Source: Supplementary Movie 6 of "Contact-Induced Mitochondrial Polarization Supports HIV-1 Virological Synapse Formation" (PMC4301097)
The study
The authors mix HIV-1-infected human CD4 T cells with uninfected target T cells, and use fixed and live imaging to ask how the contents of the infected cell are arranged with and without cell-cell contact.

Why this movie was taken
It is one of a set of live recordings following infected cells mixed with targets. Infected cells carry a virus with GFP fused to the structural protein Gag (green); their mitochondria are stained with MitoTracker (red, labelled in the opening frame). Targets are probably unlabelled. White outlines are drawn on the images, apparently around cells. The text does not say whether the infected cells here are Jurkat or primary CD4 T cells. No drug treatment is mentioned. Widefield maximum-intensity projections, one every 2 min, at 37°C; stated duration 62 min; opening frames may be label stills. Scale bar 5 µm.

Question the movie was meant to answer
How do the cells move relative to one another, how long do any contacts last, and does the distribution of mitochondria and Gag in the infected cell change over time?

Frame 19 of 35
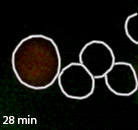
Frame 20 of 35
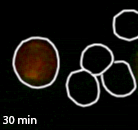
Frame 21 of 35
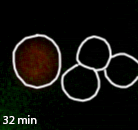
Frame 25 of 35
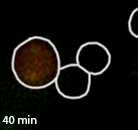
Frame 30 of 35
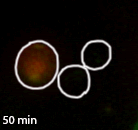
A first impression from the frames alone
The same target keeps returning to the same small sector of the infected cell about every 7–10 min. Seen: the middle target touches or nearly touches the donor at 26–28, 34, 40–42, 50 and 60 min, with another approach at 56 min. Between visits it withdraws only about 1–5 µm. By eye, each meeting falls in the same arc of the donor's edge, roughly 15–30° wide, while the donor barely moves or turns. Established: T cells can stay linked by thin membrane tethers or nanotubes after bodies separate, and Env–CD4 bonds could anchor one. Inference: the target may be leashed to one spot, so the five encounters could be a single intermittent interaction of over 30 min rather than independent short contacts. That would change the reading that contacts lasting under 6 min are too brief to polarise the donor. Confinement by the adhering upper target, or chance wandering in a small area, could give the same pattern.

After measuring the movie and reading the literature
Neighbour cell swings back to infected cell repeatedly
In one movie, an uninfected T cell briefly touches the same side of an HIV-infected T cell four or five times in 34 minutes while moving in step with a neighbouring cell that never touches the infected one, so a hidden tether is not needed to explain the returns, although none could be tested for.

No tether could be tested here: targets are unlabelled, outlines hide the rims, nothing was blocked, and frames are 2 min apart. Everything below concerns one infected cell and one target.

The returns are real in outline. After segmenting the outlines, the target meets the infected cell in five episodes: two firm (26-28, 40-42 min), two likely (34, 50) and one marginal (60); 56 min is a near miss. All 7 contact frames lie in an 11° arc, and the donor hardly moves or turns. The 7-10 min rhythm is not established.

The small arc has an ordinary explanation. The target keeps a nearly constant 8.8 ± 0.4 µm from an upper target that touches the donor in 0 of 23 frames. Pairing the two from wrong frames reproduced that constancy in 0 of 10,000 shuffles and 0 of 22 circular shifts, so the two targets are coupled. Their walls join in 17 of 23 frames; the other six show that unbroken adhesion is not demonstrated. Any swing of 90-145° around this neighbour meets or approaches the donor within about 18-25°, and simulated arcs (median 10-11°) match.

A leash made at the first touch might change behaviour afterwards. No change was detected in gap (P = 0.21) or angle (P = 0.60), but only 5 frames precede contact. Contact angles are no tighter than others, but that test would miss a loose leash: power is 0.97 for a 1° spread and 0.15 for 3°.

Some results count against my reading. A free hinge gives five or more visits in only 5-6% of runs; with a preferred angle it is 19-30%. The strong gap-swing correlation proved uninformative, since mismatched frames give it too. Target steps agree in y but not in x. Why the pair stays put, by cell adhesion or the poly-L-lysine coating, is inferred.

None of the four other live movies shows serial visits, but they were chosen for stable contacts. The visits do not build up polarisation: the facing third never exceeds 29% of either signal in 23 frames, while the same measure exceeds 85% in a polarising movie. That agrees with the paper, although two visits here appear to last at least 2 min, not under 2.

All six figures and the supplement were viewed; none shows this cell. Nanotubes that persist after T cells separate are known (PMC3185721). What is left is a small description: one neighbouring target can supply several brief contacts.

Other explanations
1. Thin tether or Env-CD4 anchor to the donor (about 10%). For: slightly more visits than a hinge predicts; donor orientation is steady; nanotubes after T cell separation are established. Against: target was already in the sector before the first touch; contact angles are not tighter than others. But the angle test has power 0.15 for a leash SD of 3°, 0.53 for 2° and 0.97 for 1°: it excludes only a tight leash. No strand is seen at 8x gain, but unlabelled targets and thick outlines make that uninformative.

2. Substrate adhesion or crowding without a target-target bond (about 15%). For: poly-L-lysine; mean squared displacement plateaus at about 6-7 µm² for the middle and 1.5 µm² for the upper cell; walls apart in 6 of 23 frames; x steps uncorrelated. Against: the two targets' distance is too constant for independent positions, though packing could also add coupling.

3. Drawing or focus effects (about 3% for the whole pattern). For: outlines shrink at 52-58 min (donor area 1381 to 1186 px, middle target 662 to 484), and late joins depend on threshold. Against: gap against summed radii r = -0.20.

4. Different targets making the visits (about 2%). Positions are continuous after frame 13, but nothing labels the cell.

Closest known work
Nearest: PMC4301097 (source, opened). Same movie; reports transient contacts without polarisation. Left as new: only the description that one target made the 4-5 visits, in one arc, beside a second target.
PMC3185721 (review, opened): cites Sowinski et al. 2008 for Env-dependent nanotubes detectable after infected and target T cells separate, as possible 'stretched synapses'. Same as the reader's proposed mechanism; none is shown here.
PMC4690882 (opened in passages): infected cells and small syncytia contact targets transiently and can transfer particles; syncytium contacts in lymph node lasted no longer than two minutes. Same brevity, different setting; no same-site return in those passages.
Not opened, seen in search only: PMC6334456, PMC9587459.

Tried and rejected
Gap-swing correlation (r = -0.84) as support for a hinge: withdrawn, mismatched frames give the same value. Periodicity: not significant. Focus-driven gaps: r = -0.20. Tighter angles at contact: not found, but low power. Change after first contact: none detected, n = 5 frames before. Strand in the gap: none seen, uninformative. Build-up of polarisation over visits: none; the contact-facing third holds 18-28% of red and 17-29% of green in 23 of 23 frames (13-35), with 26-30% of the area. The same measure reaches 86% red and 87% green in file sm4 (Movie 3 by legend, folder other3), so it detects real polarisation.

